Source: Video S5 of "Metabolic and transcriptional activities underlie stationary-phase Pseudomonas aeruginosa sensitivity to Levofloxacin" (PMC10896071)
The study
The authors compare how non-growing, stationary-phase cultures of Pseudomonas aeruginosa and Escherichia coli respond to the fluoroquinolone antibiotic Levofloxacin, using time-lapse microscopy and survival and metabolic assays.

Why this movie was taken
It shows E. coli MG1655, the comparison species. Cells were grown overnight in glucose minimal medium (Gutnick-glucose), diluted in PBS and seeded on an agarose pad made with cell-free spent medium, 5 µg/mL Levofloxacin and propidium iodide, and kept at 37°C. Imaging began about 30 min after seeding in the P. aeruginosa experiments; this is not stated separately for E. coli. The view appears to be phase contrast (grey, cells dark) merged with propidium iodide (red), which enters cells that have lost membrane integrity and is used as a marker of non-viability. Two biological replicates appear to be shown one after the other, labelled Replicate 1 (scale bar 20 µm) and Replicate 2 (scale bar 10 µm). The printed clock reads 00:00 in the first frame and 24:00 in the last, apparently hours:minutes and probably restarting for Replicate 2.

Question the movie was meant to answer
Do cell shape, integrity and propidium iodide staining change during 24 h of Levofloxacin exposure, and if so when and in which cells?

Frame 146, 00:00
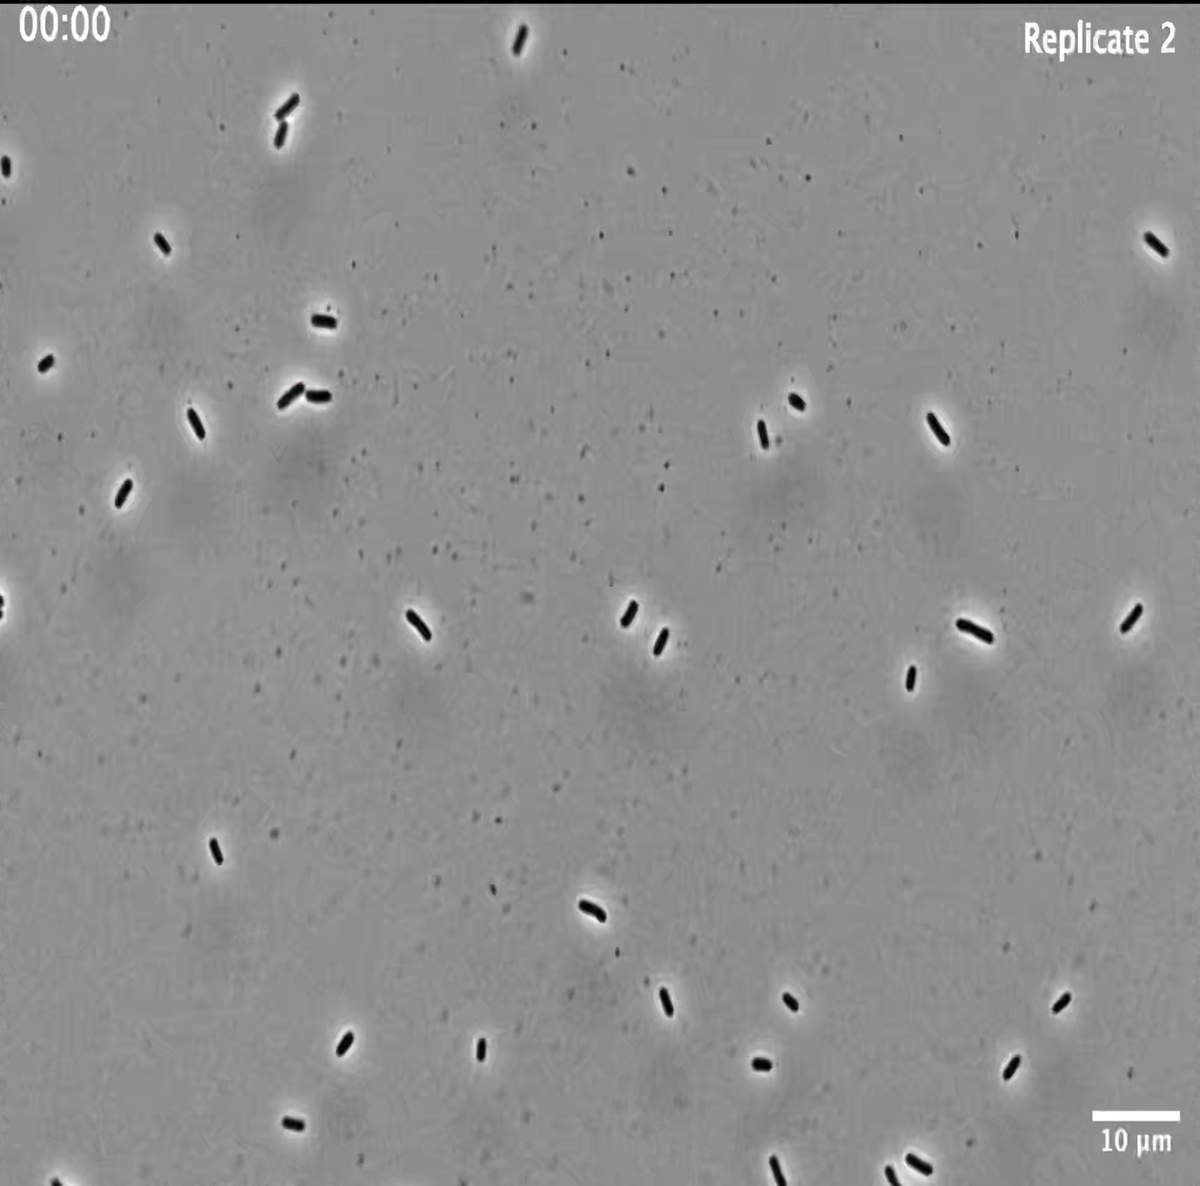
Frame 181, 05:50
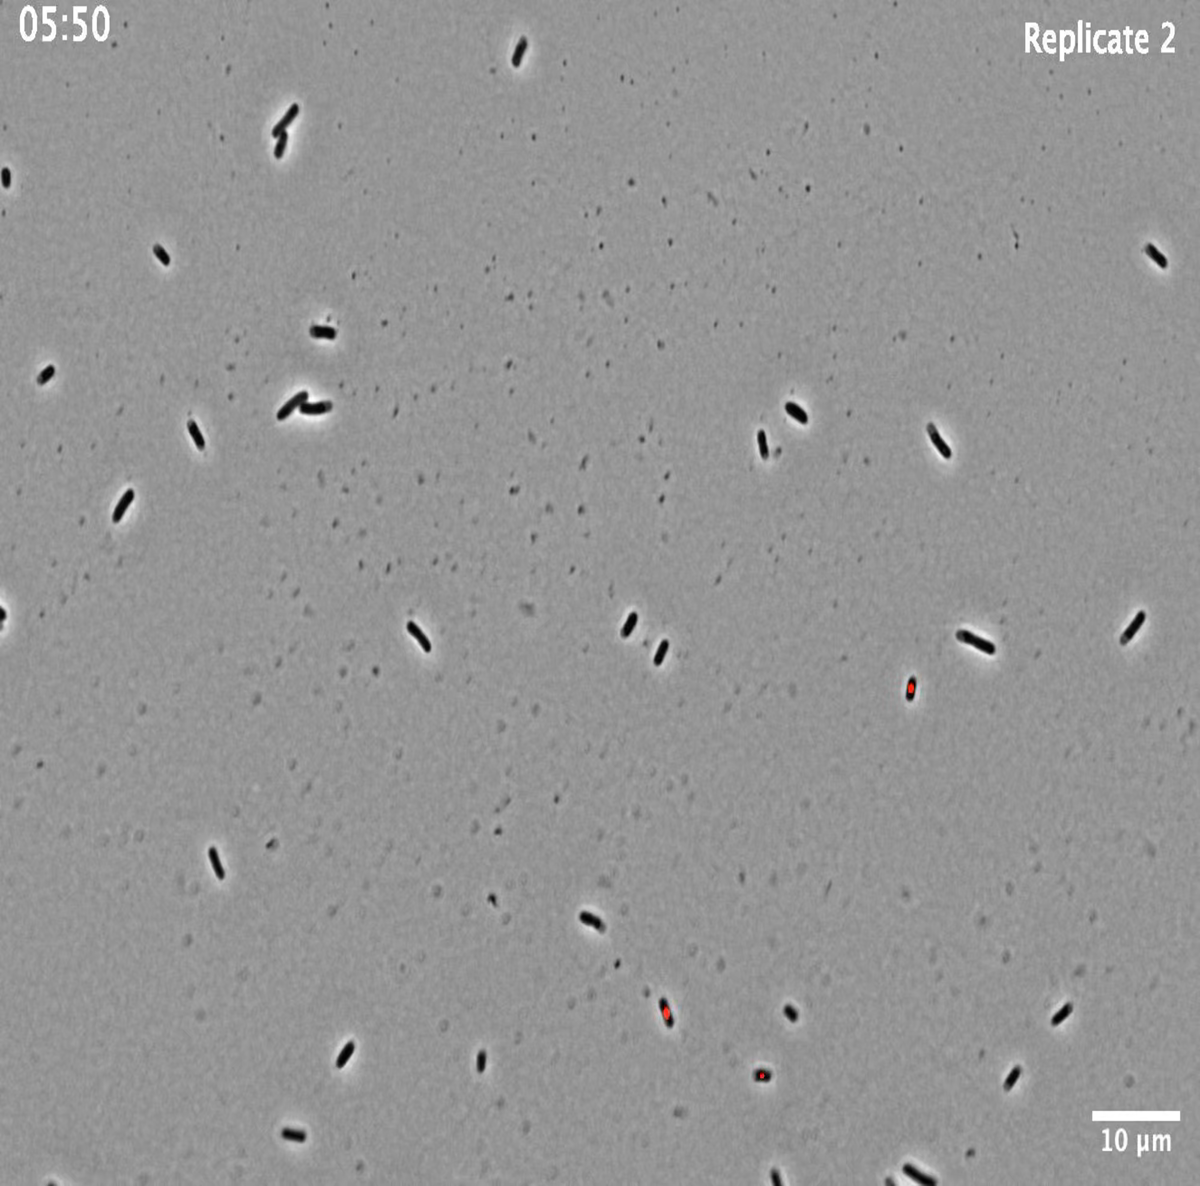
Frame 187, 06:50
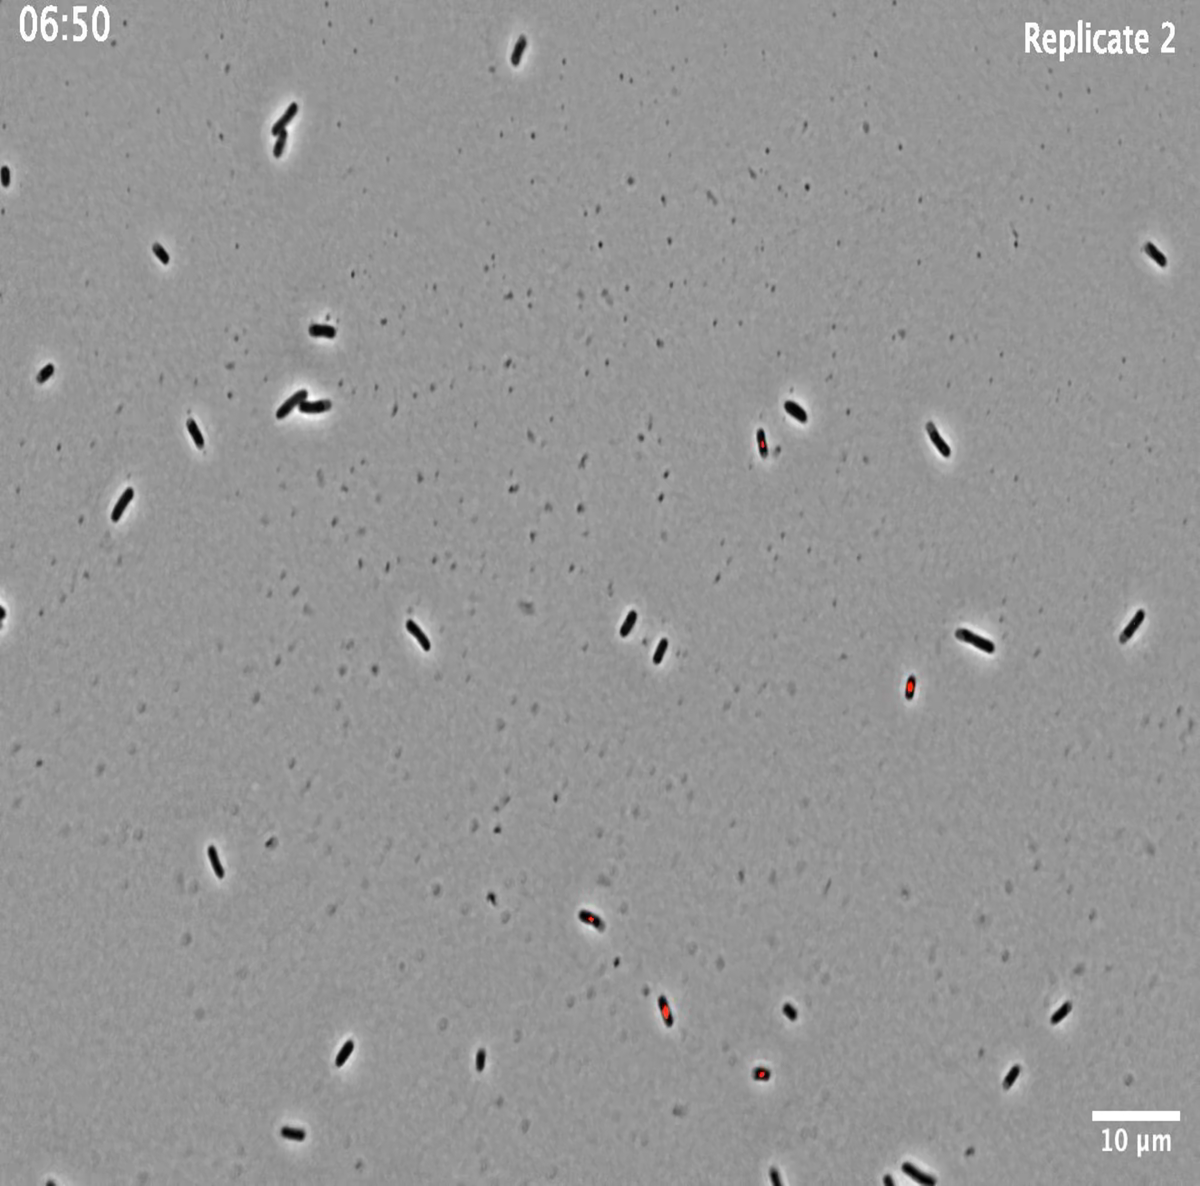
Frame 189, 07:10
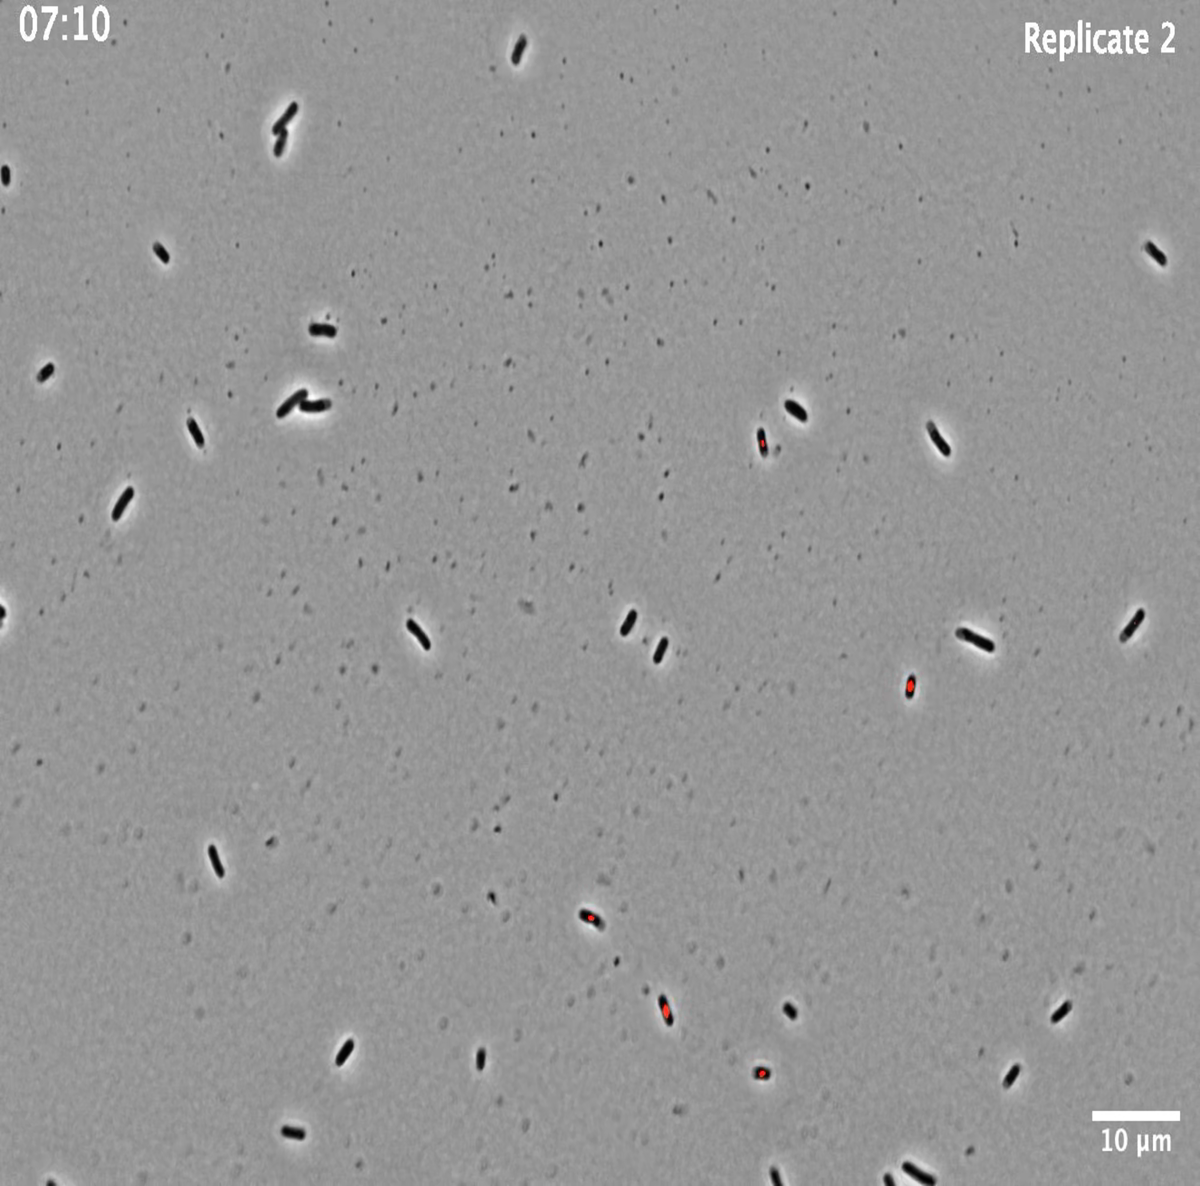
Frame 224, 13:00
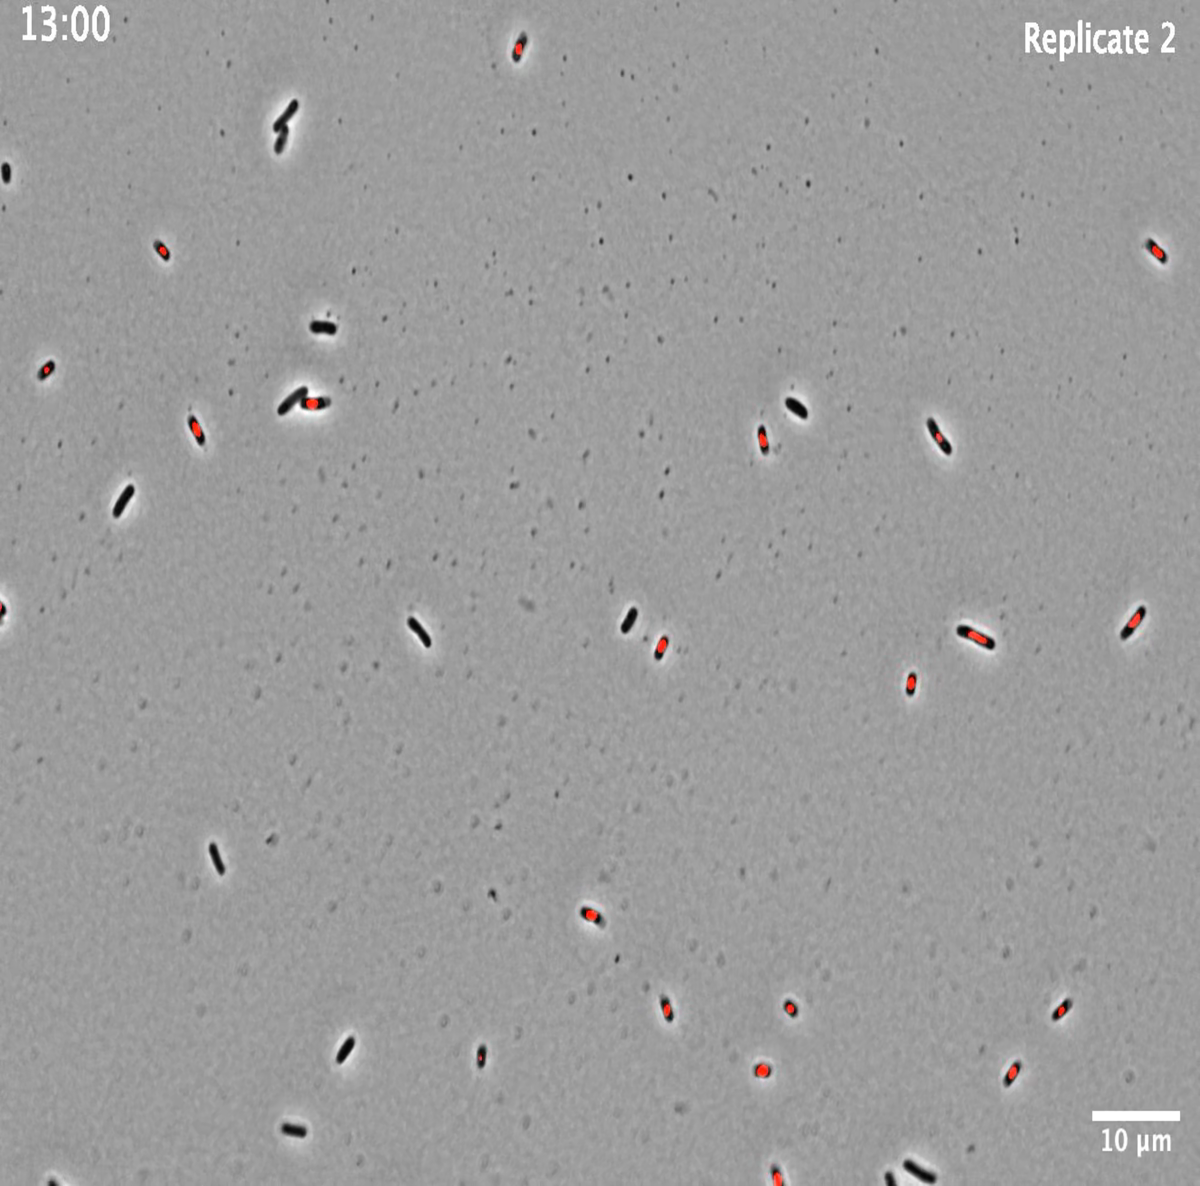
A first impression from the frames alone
Abrupt one-sided cytoplasmic withdrawal precedes propidium iodide entry by up to about ten hours in starved cells. Seen: dark cytoplasm leaves one pole within about 10 min, mostly at 1-5 h in Replicate 2, inside an unchanged rod outline. Propidium iodide appears half an hour to about ten hours later. Established: similar plasmolysis is reported in growing E. coli on a fluoroquinolone. Inference: a small-solute leak or loss of turgor comes first and the dye-sized breach much later, so propidium iodide would date the failure hours too late. The long lag in non-growing cells is the unusual part. Pad drying or osmotic change could contribute, although the scattered timing argues against a shared shift.

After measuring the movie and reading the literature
Starved E. coli shrink abruptly before dye enters
In one movie of starved E. coli on levofloxacin, most rods suddenly shorten by about a tenth, often pulling their contents off one end, and usually take up a death dye only afterwards, although much of the reported ten-hour delay comes from how high the dye display is cut off.

What cannot be tested comes first. There is no drug-free or resistant E. coli movie, no voltage or solute dye, and only displayed, compressed intensities. Levofloxacin as the cause, and a solute leak as the mechanism, are inferences.

The first reader nevertheless saw something real. Rods in both E. coli replicates abruptly change. In Replicate 2, dark cytoplasm leaves mainly one pole in 16 of 23 rods that break, leaving a grey gap with a sharp border. The onset takes one to three frames, but in about eight rods the gap goes on widening for hours. The outline is not unchanged: it shortens by about a tenth, at both ends, at near-constant width. Many rods lengthen beforehand; 22 late-breaking Replicate 1 rods gained a median of 20%.

Dye usually follows. All 18 dye-positive Replicate 2 rods broke first, as did 63 of 67 in Replicate 1, against 41-49 by shuffling. Some measurements go the other way. A mirror-image search finds abrupt lengthening too, in 14 of 25 and 50 of 80 rods, so steps alone are not specific. Break time does not predict dye time in Replicate 2. Six of ten Replicate 1 rods without a break still gained dye.

The ten-hour delay is mostly not biology. In Replicate 1 at the lowest threshold, dye appears a median 0.7 h after the break, within 1 h in 40 of 67 rods; raising the threshold alone gives 6.8 h, like Replicate 2. Replicate 2 red is zero and then jumps, so it is clipped. Fifteen of 67 rods still lag over 2 h, so a real delay may exist in a minority. A thresholded dye call still dates failure hours late.

Withdrawal is not a sure sentence. Three of seven dye-negative Replicate 2 rods withdrew and refilled, a fourth marginally; their viability is unknown and one shows a gap again by 23 h.

The paper says that E. coli morphology is unchanged, and Fig. 2B plots only status classes. I could not open the Fig. S3 image. The phenomenon is known: PMC8055701 shows plasmolysis, turgor loss, arrested elongation and dye entry on ciprofloxacin, less in stationary cells. What is left is its frequency in these starved rods, slow dye filling, and refilling in three rods against that paper's 'irreversible' label. The two P. aeruginosa movies opened show no clear counterpart, but tracking there was crude.

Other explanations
1. Two-stage failure, solute leak first and a dye-sized breach hours later (first reader). For: Rep 2 lag, no Rep 2 break-dye correlation, 15 of 67 Rep 1 rods lagging >2 h at the lowest threshold. Against: 40 of 67 lag <=1 h, and a higher threshold alone reproduces the Rep 2 lag. About 15-20% as the main account; plausible for a minority.
2. Pad drying or osmotic shift. For: could plasmolyse rods at constant width, and refilling fits osmotic adaptation. Against: scattered times, dye in most rods; PMC8055701 saw no dye after osmotic shock alone. About 5-10% as sole cause.
3. Starvation, dye or light rather than levofloxacin. The paper reports that propidium iodide does not alter viability in culture (Fig. S2 caption). Not excluded: about 20% for a material part.
4. Focus, tilt or detector noise. For: defocus and about 10 px drift early in Rep 2, and the mirror detector fires often. Against: sharp gap borders, constant width and halo, dye order beyond shuffling. Under 5% for the clear gaps; breaks before about 1.5 h and step-only breaks are less secure.
5. Codec steps in faint red at 5, 10, 15 h (a check kymographs; cause inferred). These should delay faint dye rather than advance it, but untested.

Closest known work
Nearest: PMC8055701 (opened). E. coli on ciprofloxacin and other fluoroquinolones: abrupt phase-light zones in about 90% of cells, proven plasmolysis, turgor and potassium loss, elongation ending at condensation, SYTOX Blue rise during condensation, lysis minutes to hours later; less condensation in stationary-phase cells. Same: lengthening, abrupt withdrawal, dye. Left as new: frequency in starved rods on spent medium, slow dye filling without evident lysis, and refilling in 3 (perhaps 4) dye-negative rods, where that paper calls condensation irreversible for ciprofloxacin (it reports length oscillations for kanamycin).
PMC9927147 (opened): stationary-phase E. coli put in LB with ciprofloxacin elongate at MIC; dye only at 24 h, so no ordering.
PMC12074638 (opened): ciprofloxacin persister histories; returned passages do not describe withdrawal before dye.
PMC8386018 (abstract only): tip plasmolysis in E. coli envelope mutants.
PMC5007472 (abstract only): live propidium iodide time-lapse in another bacterium.

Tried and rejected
- First Rep 1 segmentation found 5 cells; replaced.
- Break search limited to frames before dye is biased to the claimed order; replaced by a dye-independent first-break search.
- Largest-drop search in Rep 1 gave 7 dye-before-break cells; first-break search leaves 4.
- Mistracked Rep 1 cell 44 was in the a check lists; removing it leaves counts and medians at thresholds 5, 20 and 60 unchanged.
- Mirror-image lengthening test showed that step detection alone is unspecific; I no longer use break counts alone as evidence.
- Refilling after dye onset (rods 7, 11, 23) dropped from the counts: dye changes the grey inside rods. Before dye, rods 13, 14 and 22 met the refill criterion, but for 13 and 22 the gap measure is disturbed just before dye.
- P. aeruginosa counts mix lysis, division and shrinkage; not used as rates.
- Faint transient red in Rep 1 and sudden red loss in Rep 2 rods 1 and 11 not pursued.

